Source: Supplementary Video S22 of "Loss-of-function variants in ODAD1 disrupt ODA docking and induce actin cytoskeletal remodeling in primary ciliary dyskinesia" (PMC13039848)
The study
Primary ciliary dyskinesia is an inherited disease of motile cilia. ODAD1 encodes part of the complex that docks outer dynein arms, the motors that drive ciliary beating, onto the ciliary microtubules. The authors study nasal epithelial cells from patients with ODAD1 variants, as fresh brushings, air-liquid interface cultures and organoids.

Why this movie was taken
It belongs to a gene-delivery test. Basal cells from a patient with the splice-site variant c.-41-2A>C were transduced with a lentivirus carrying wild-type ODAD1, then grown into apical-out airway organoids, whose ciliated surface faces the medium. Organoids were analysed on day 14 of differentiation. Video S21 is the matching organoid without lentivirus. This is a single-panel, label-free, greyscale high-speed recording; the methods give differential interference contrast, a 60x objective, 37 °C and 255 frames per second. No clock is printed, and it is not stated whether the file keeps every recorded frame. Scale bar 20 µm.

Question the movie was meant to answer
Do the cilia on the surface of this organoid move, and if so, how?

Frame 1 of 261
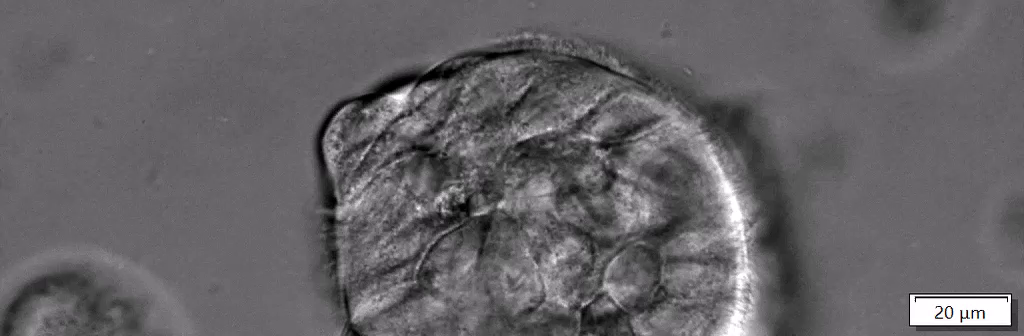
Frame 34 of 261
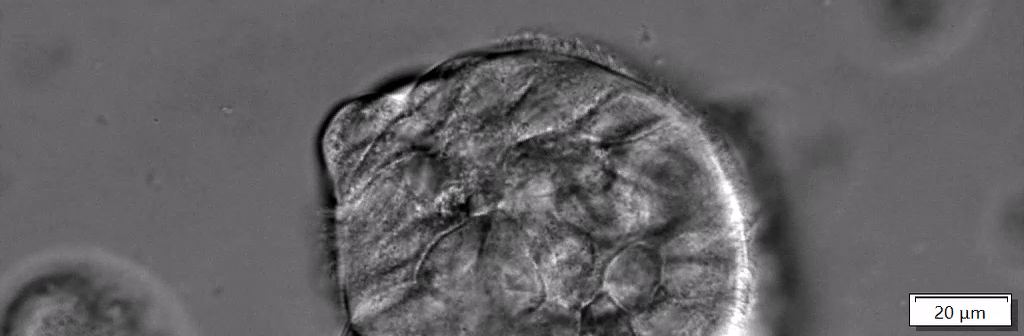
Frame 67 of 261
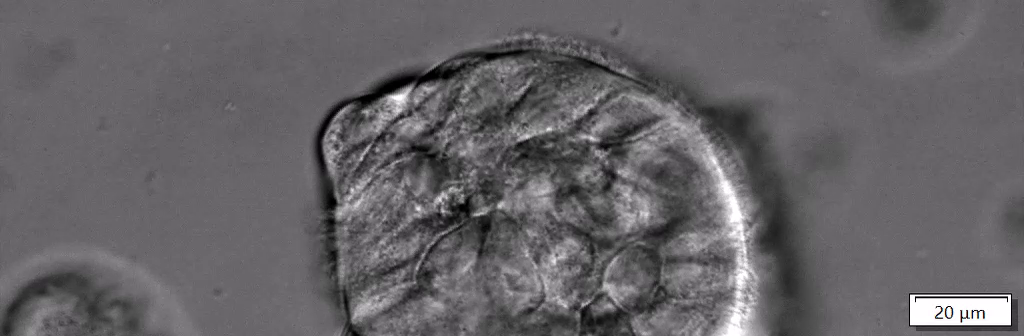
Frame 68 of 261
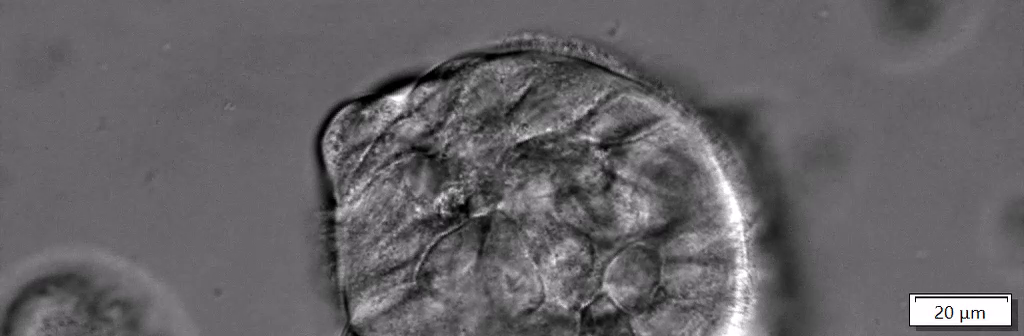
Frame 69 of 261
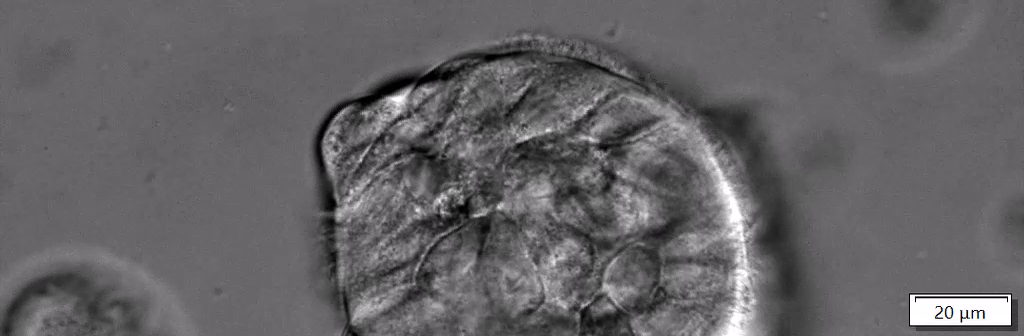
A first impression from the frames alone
Each patch keeps its own beat period, with about a twofold spread on one small organoid. Postures recur about every 3 frames on the top, 4 at the uppermost left projection, 5 high on the right flank and 6 low on it, and the values hold from start to end. The 2:1 ratio does not depend on the unknown frame interval, provided the omitted frames have not aliased the beats. Known biology: dynein complement, cilium length and maturity all affect beat rate. Inference: if delivered ODAD1 differs between clones of transduced basal cells, outer-arm occupancy could be graded, making beat period a cell-by-cell readout of rescue dose. Normal cell-to-cell variation is the main alternative.

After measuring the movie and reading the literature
Ciliated patches on one organoid beat at different rates
On a gene-corrected airway organoid, the ciliated patches that held a steady rhythm beat at rates up to 1.8-fold apart, and because healthy airway cells from the same study also form a patchwork of rates, the spread alone does not show how much of the gene each cell received.

The dose interpretation cannot be tested with these movies: none measures ODAD1, and no healthy organoid was filmed. What can be tested is the spread of rates.

Ciliated patches on this organoid do beat at different rates. Five of eight regions hold their rate through six windows: top 3.2 frames per beat, left projection 4.0, high right 4.7, an en-face patch 5.1 and low right 5.7. Three of eight wander, including the slowest and the fastest, so the headline 2.27-fold range shrinks to 1.78-fold among steady patches. An automatic grid agrees at 1.82-fold, although its strictest threshold leaves just one small range. The first reader was right about distinct rates, and overstated that every patch holds and that the ratio is twofold.

Frames must have been omitted, since the full 255 fps would imply a 49.5 Hz beat. Matching the duration of the 2,000-frame AVIs gives 33.3 fps, and rates inside Fig. 7f's range. This is inference; aliasing was not excluded directly.

The other rescued organoid (S20) repeats the pattern at 2.23-fold, and both untreated organoids show no beating. A healthy ALI field is also a patchwork, spanning 2.67-fold, and equal-sized draws from it match S22's range 26-40% of the time at the two looser thresholds. The paper's healthy organoid points span about 4.8-13.9 Hz by eye. Stable, cell-linked frequency patches are known in zebrafish. Ordinary variation between ciliated cells is thus the simplest account.

Some measurements go the other way. Relative spread is larger in both rescued organoids (CV 0.21, 0.29) than in both healthy movies (0.14, 0.11); S20 exceeds S10 draws at every threshold, S22 only at looser ones. Neighbouring blocks are not independent, and the healthy samples are a day-24 sheet and a fresh brushing, so culture format could explain this. Partial ODAD1 function does slow beating, and V5 staining is patchy. On the other side, the nominal dose was about 87 infectious units per cell, and Dnai1 rescue mostly raised the active area, with rates in the normal range but sometimes below control.

The source paper plots scattered frequencies in Fig. 7f but, in the passages read, neither maps them on one organoid nor relates them to expression; Fig. S7 has no frequency data. What is left as new is a map of rates within two rescued organoids. Matched healthy organoids, then V5 and DNAH9 staining of the same filmed cells, would decide.

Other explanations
1. Graded ODAD1 dose contributes measurably (about 25%, inferred). For: larger CV in 2 of 2 rescued organoids than in 2 of 2 healthy movies; partial ODAD1 function gives 6.1 versus 15.6 Hz with mixed outer-arm presence; V5 is patchy in Fig. 7d,e. Against: no dose marker in the movie; nominal 87 infectious units per cell (computed) argues against many low-copy cells if the titre holds; Dnai1 rescue shows dose chiefly raising active area, with rates in normal range, though below control in some cases. 
2. Aliasing makes the differences (about 5%): S22 aliases would be about 22-29 Hz, outside Fig. 7f; not excluded directly. 
3. Codec or lamp artefact (below 1%): background and 2 of 2 untreated organoids lack peaks. 
4. Viewing angle, focus, mucus load along the rim: untested, may contribute under either account. 
5. Counting harmonics: plausible for isolated blocks (14 Hz), not for the intermediate series of rates.

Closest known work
Nearest: PMC9940908 (opened): zebrafish nose and brain cilia, stable frequency patches corresponding better to individual cells than to the carpet. Same phenomenon; different tissue and no rescue. 
Nearest in rescue: PMC12633742 (opened): Dnai1 mRNA, field heat maps of CBF, dose raises active area; mouse ALI, no per-cell dose-rate link in passages read. 
PMC8835943 (opened): partly functional ODAD1, slower beat, mixed outer arms; a patient variant, not gene delivery. 
PMC2650261 (opened): lentiviral DNAI1 rescue, 9.95 +/- 1.23 and 11.31 +/- 0.85 Hz, no strong spread. 
PMC10394421 (opened): CBF maps and scatter per field in airway cultures. 
PMC5364668 (opened): nasal spheroid mean CBF. 
PMC10651219, PMC8647008: search results only. 
Left as new: only the map of steady rates within 2 ODAD1-rescued organoids.

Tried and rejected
Uneven-sampling alias test: an apparent 0.2% gain at 7.66 source frames per file frame did not survive a wide sweep. The claim that S22's spread exceeds any S10 draw was dropped after applying the same steadiness filter to both. Frame-difference spikes lie mainly in static body texture and look like codec refreshes (cause inferred). Low-edge blocks in the organoid body were treated as texture noise. Two apparent S21 blocks vanished with the scale-bar zone masked. A check returned no output; a check replaced it. The second organoid in the corner of S20 (0.334 overall, thirds 0.307-0.336) was kept out of the a check spread. Folders in /data that I had not opened were left unused.

